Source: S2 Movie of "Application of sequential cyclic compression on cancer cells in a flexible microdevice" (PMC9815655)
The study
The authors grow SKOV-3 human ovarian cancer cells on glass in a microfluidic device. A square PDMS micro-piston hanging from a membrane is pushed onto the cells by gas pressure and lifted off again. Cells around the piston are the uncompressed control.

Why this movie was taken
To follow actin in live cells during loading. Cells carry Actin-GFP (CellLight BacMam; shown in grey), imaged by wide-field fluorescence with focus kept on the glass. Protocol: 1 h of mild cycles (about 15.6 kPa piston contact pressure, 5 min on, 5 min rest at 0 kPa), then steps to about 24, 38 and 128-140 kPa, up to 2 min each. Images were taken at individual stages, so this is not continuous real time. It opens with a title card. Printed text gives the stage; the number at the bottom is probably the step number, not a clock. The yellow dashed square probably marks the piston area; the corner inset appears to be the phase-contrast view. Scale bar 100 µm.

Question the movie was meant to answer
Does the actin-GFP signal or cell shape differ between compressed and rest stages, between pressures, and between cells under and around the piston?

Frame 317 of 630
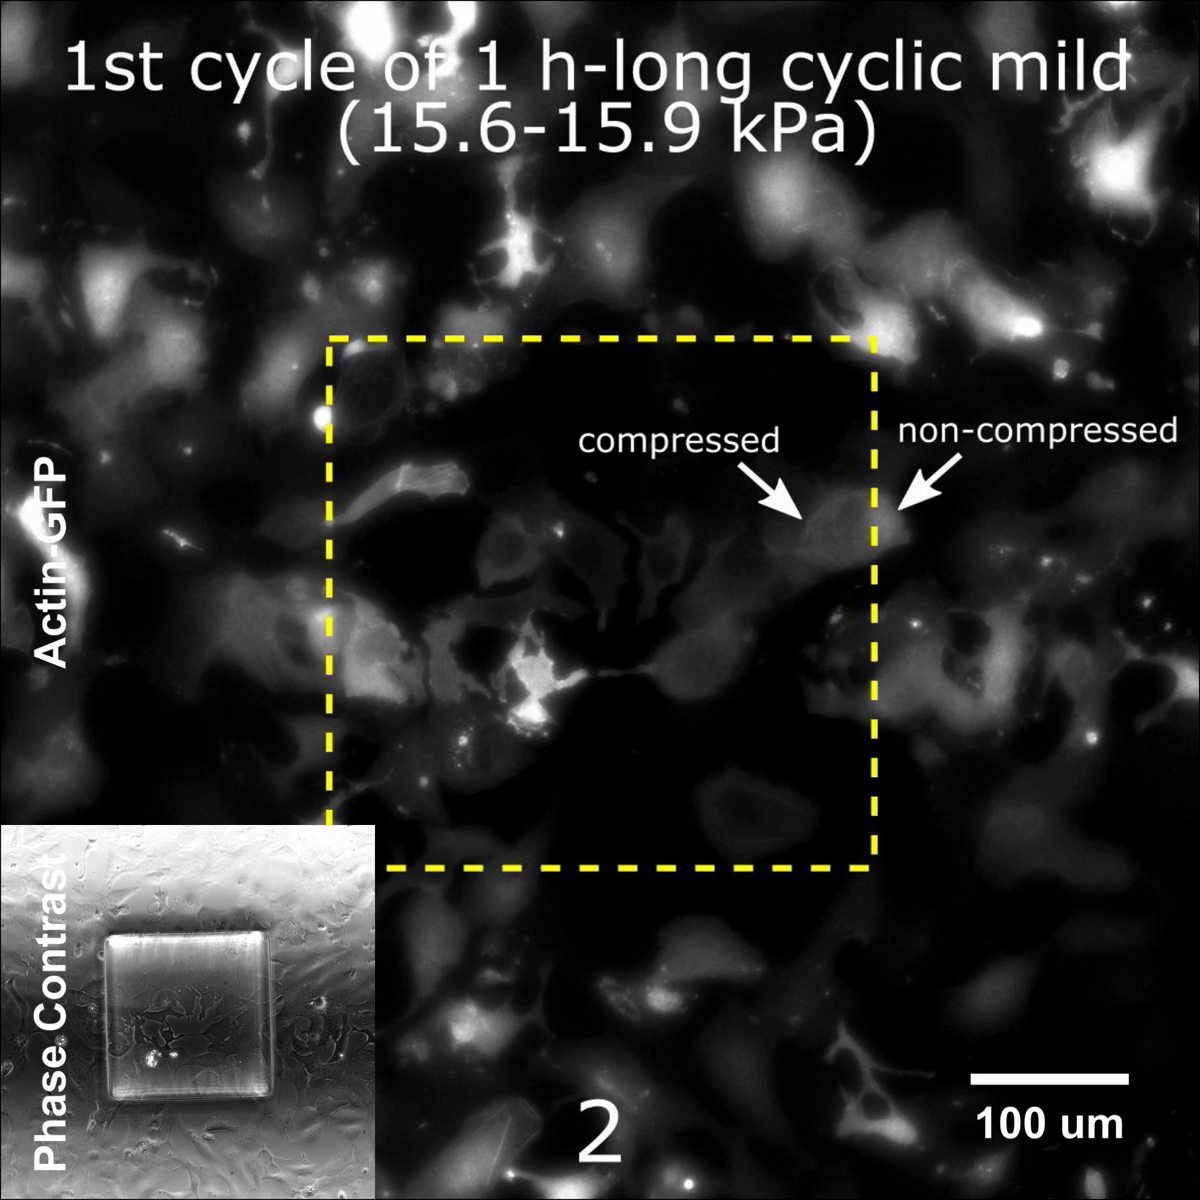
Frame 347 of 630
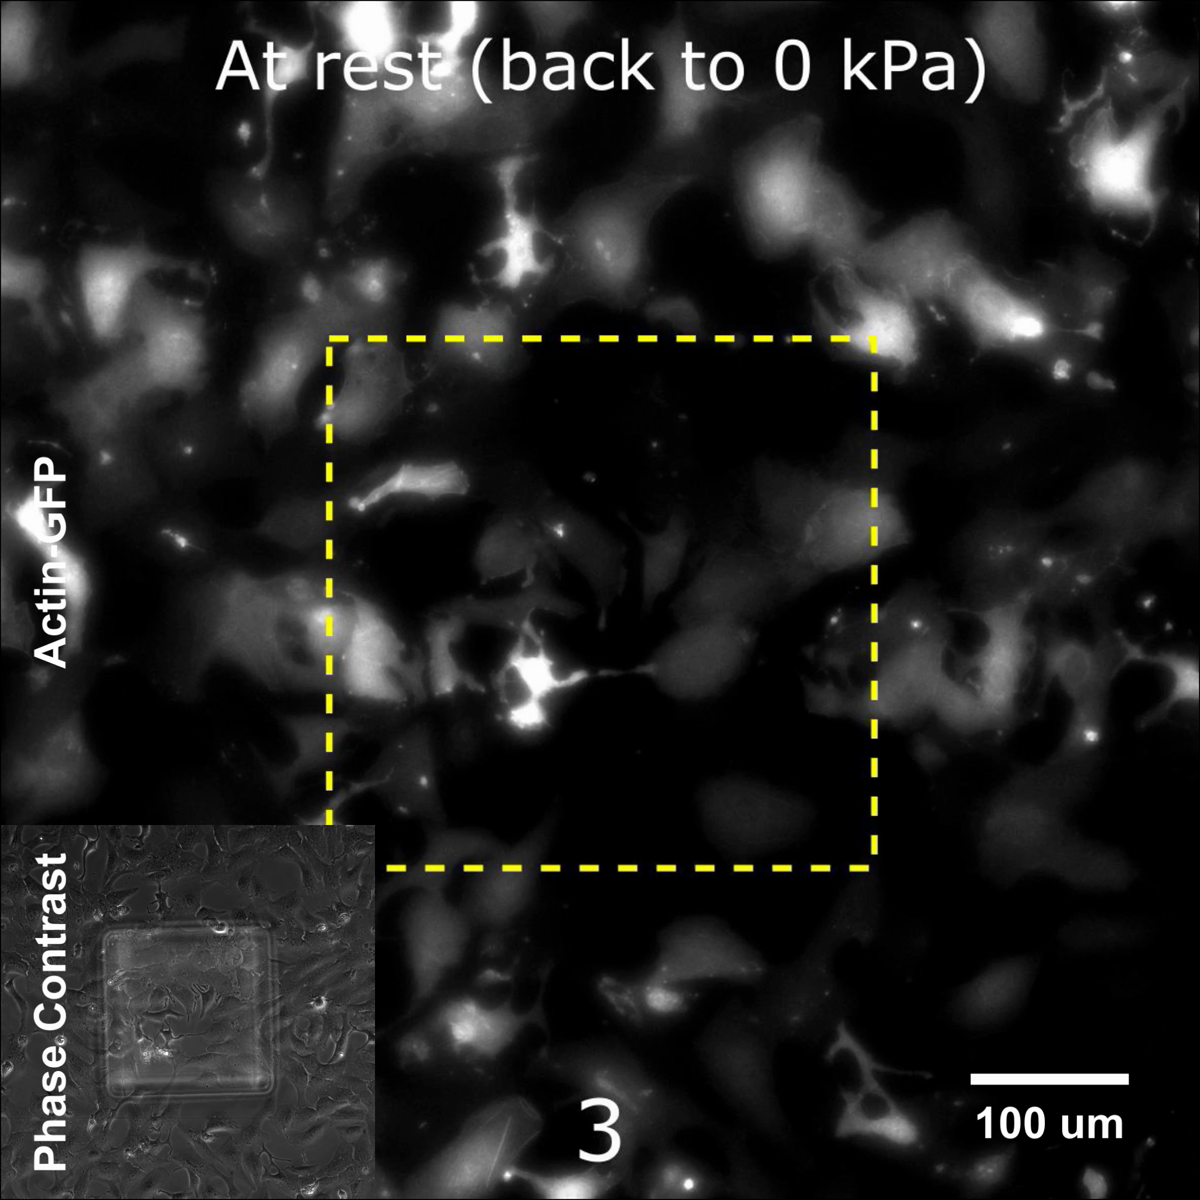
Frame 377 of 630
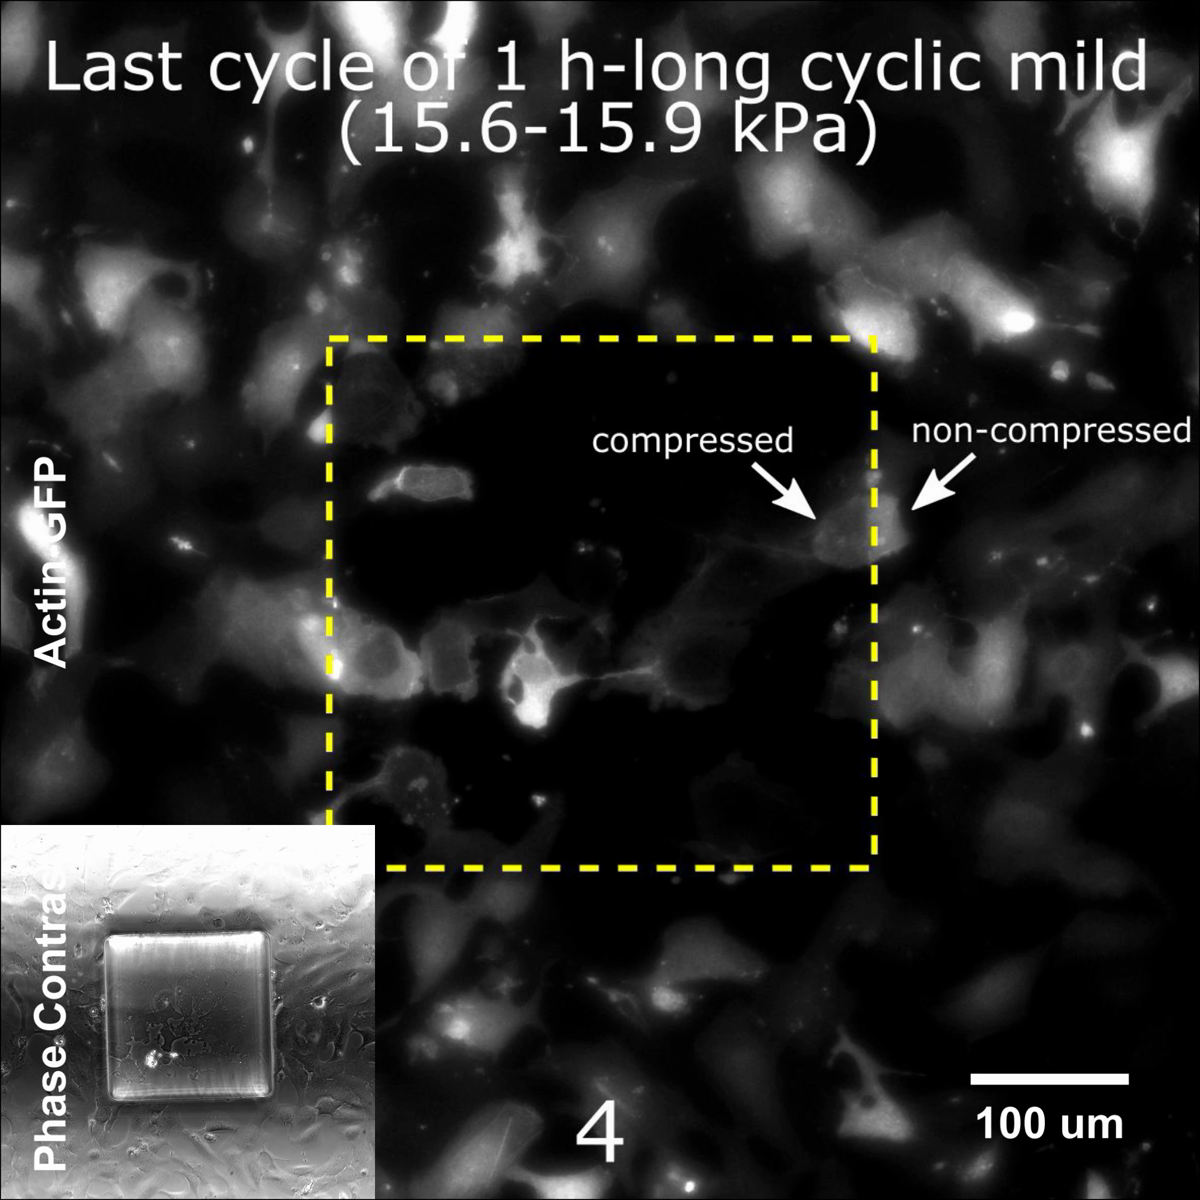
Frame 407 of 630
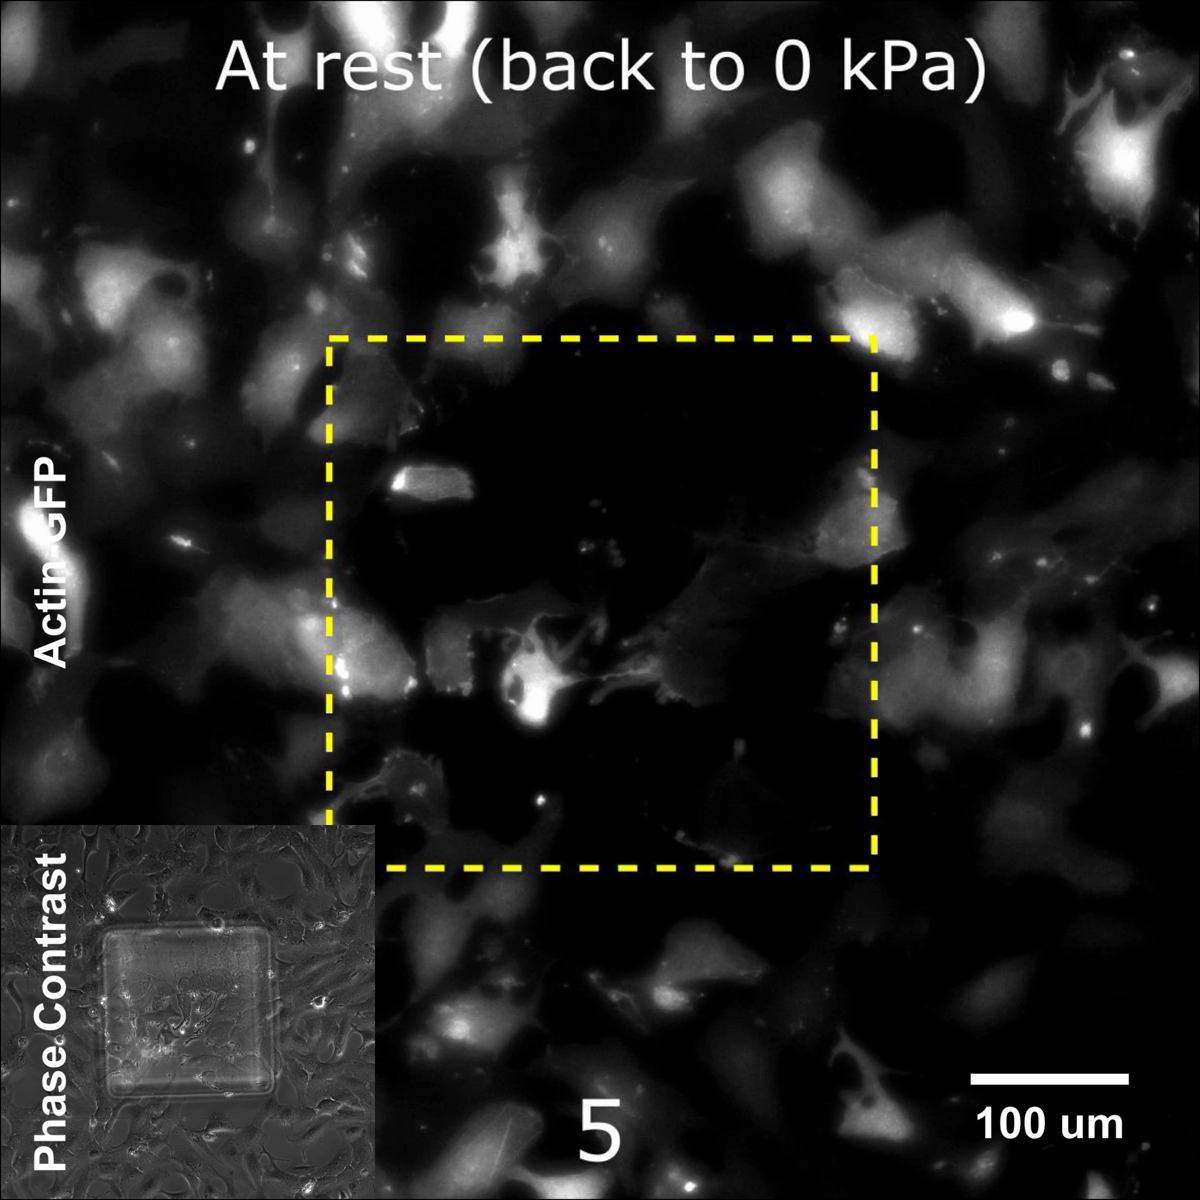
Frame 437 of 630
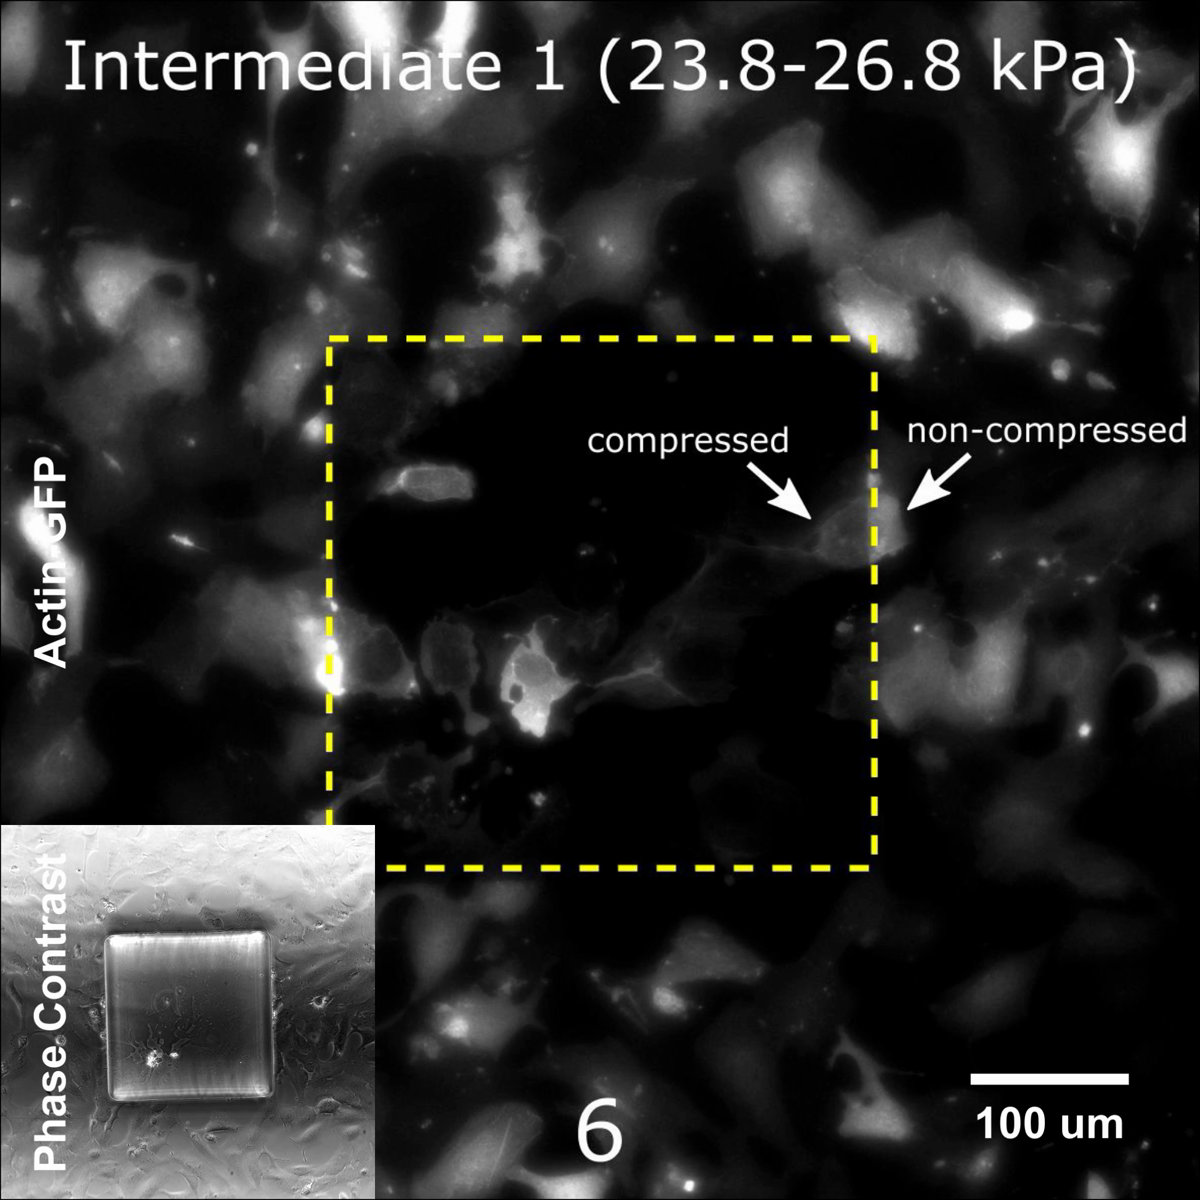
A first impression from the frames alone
Several cells stay visible while pressed and lose their Actin-GFP only by the next rest image, so unloading may be the damaging step. Frames: the cell below the branched cell keeps its outline under the first load (317) and is a faint disc at rest (347). The corner cell is a sheet at about 24 kPa (437-458) and only beaded threads at rest (467). The left-edge lobe is visible under severe load (557-581) and gone at rest (587). This happens at three different pressures. The isolated oval cell is a counterexample: it is already gone under the 38 kPa load (493 to 511). Inference: a flattened cell may tear because it sticks to the lifting PDMS, because inflow shears it as the gap reopens, or because the piston had been sealing a membrane already torn under load, so that cytosol leaks only on release. If so, peak pressure would be the wrong measure of injury, and number of releases or lift-off speed might predict loss better.

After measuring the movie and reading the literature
Few cells vanish only after the piston lifts
Three of 16 measured cell regions under a soft piston were visible while pressed and largely lost their fluorescent actin by the next rest image, but as many or more disappeared between a rest image and the next press, so the movie does not show that lifting the piston does the damage.

A soft square piston was pressed onto ovarian cancer cells making GFP-actin and lifted at rising pressures. The first reader saw some cells survive in pressed images and go missing at the next rest, and asked whether lifting is the damaging step.

The tests that question needs (imaging through lift-off, a leak dye, different unloading speeds, a look at the piston face) cannot be run here. The movie is 11 stills, one per state, so failure late in a hold looks the same as failure at lift-off. The tests that could be run went against a special role for release. Among 16 hand-drawn regions, a fixed rule places 1-2 losses at a release, 4-5 at a single load step and 2-3 across an unseen hour of cycles. Two of the load losses fall at the dimly displayed stage 10 and may be overcounted. The area measure gives no stable preference, and its one result favouring release rests on the last image.

The drops the reader named are nevertheless there. The cell below the branched cell falls from 41 to 9 across the first release, having already dimmed under load. The corner cell brightens at two rests, then becomes beaded threads at the rest after about 24 kPa, though the rule dates its final loss to the next press. The left-edge lobe falls from 55 to 5.5 after the severe press and is cut at the piston border. Control patches do not drop as far. Flattening under load and re-rounding at rest explain the earlier dimming and brightening.

Something else in this movie copies the pattern. At rest the piston hangs about 108 µm above focus. One bright object appears in all five presses and is dim at the rests between, with none like it in a larger control area; a granular phase-contrast mass does likewise. It probably sits on the piston, which is inferred. The first and corner cells do not come back at the next press, so this is not enough to explain them; for the lobe no later press was recorded.

The source figure already marks the lobe as completely disrupted in the rest image after the severe press, and the text ties disruption to pressure. Corrected means rise slightly at rest. My limited searches found no paper on loss at release under a piston. What is left as new is small: the timing of two losses, the count, and the object that returns with the press. The unloading idea remains possible for up to three regions and is unproven.

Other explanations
1. Material carried up on the piston and out of focus. Present in this movie; about 15% as the explanation of the three losses. For: an object at (447,386) is 81, 66, 63, 62, 42 when pressed and 17.5, 5.2, 5.8, 4.2, 4.3 at the rests after, the only site pressed-only in all five presses and none in a control area about twice as large. A granular phase mass near the first cell returns at each press (correlation 0.92, 0.87, 0.66, 0.61 with stage 2; -0.17 to 0.12 at rest). Against: the first cell's signal is 0.4 and the corner sheet 0.9 at the next press. Not testable for the lobe. A carried cell that also lost its label is not excluded. That the object rides on the piston is inferred; the shift test was inconclusive.

2. Injury at unloading by adhesion, inflow or unsealing. About 12% as the main cause of loss under the piston. For: the three drops, the cut lobe, the threads, and abrupt-looking pressure falls in the representative trace. Against: the counts in a check.

3. Failure late in the hold, after the pressed image. Cannot be separated from 2; included in the best explanation.

4. Local crushing by the granular mass over the first cell at stage 2. About 10% for that cell only.

5. Display clipping, gain and drift. Under 5% for the three drops: background is clipped to zero and stage 10 is displayed dimmer, but controls do not drop as far. Clipping and the dim stage 10 could inflate the stage 9 to 10 load losses (2 of the 4 load cases at 0.2-0.33).

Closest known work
PMC9815655 (opened, source) is the nearest: same cells and field, disruption reported with pressure and shown in rest images, including the lobe. Left as new: the timing of two further losses (first cell, corner cell), the count of losses by step, and the pressed-only object.
PMC6198036 (opened, keyword passages): Ho 2018, cyclic compression of single cells; incomplete recovery; no loss at release in the passages read.
PMC11751512 (opened, keyword passages): same device family without contact; not about injury.
PMC8554307 (not opened; abstract opening seen): membrane tearing by detaching bubbles, a different system.
Casares 2015, hydraulic fracture during epithelial stretching (not opened; seen as a citation in PMC7326957): remembered as cracks on stretch release; a lead only.

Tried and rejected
Whole-piston mean brightness falls at every release (23.9 to 20.7, 18.8 to 15.6, 16.4 to 13.3, 15.3 to 11.9, 11.8 to 9.25). This favours the first reader but was not used, because pressed images carry an arrow and label in the square, the background is clipped and flare rises; Fig 4's corrected means go the other way.
Raw area loss at threshold 25 was larger at releases, but much of it returned at the next press.
Regression gain correction was rejected because control cells move.
The test of piston against glass coordinates was inconclusive.
Pressed-only spots in S1 were not interpreted; many lie on the bright piston rim.
Rectangles on the first cell's site after stage 5 were rejected because a neighbour enters.

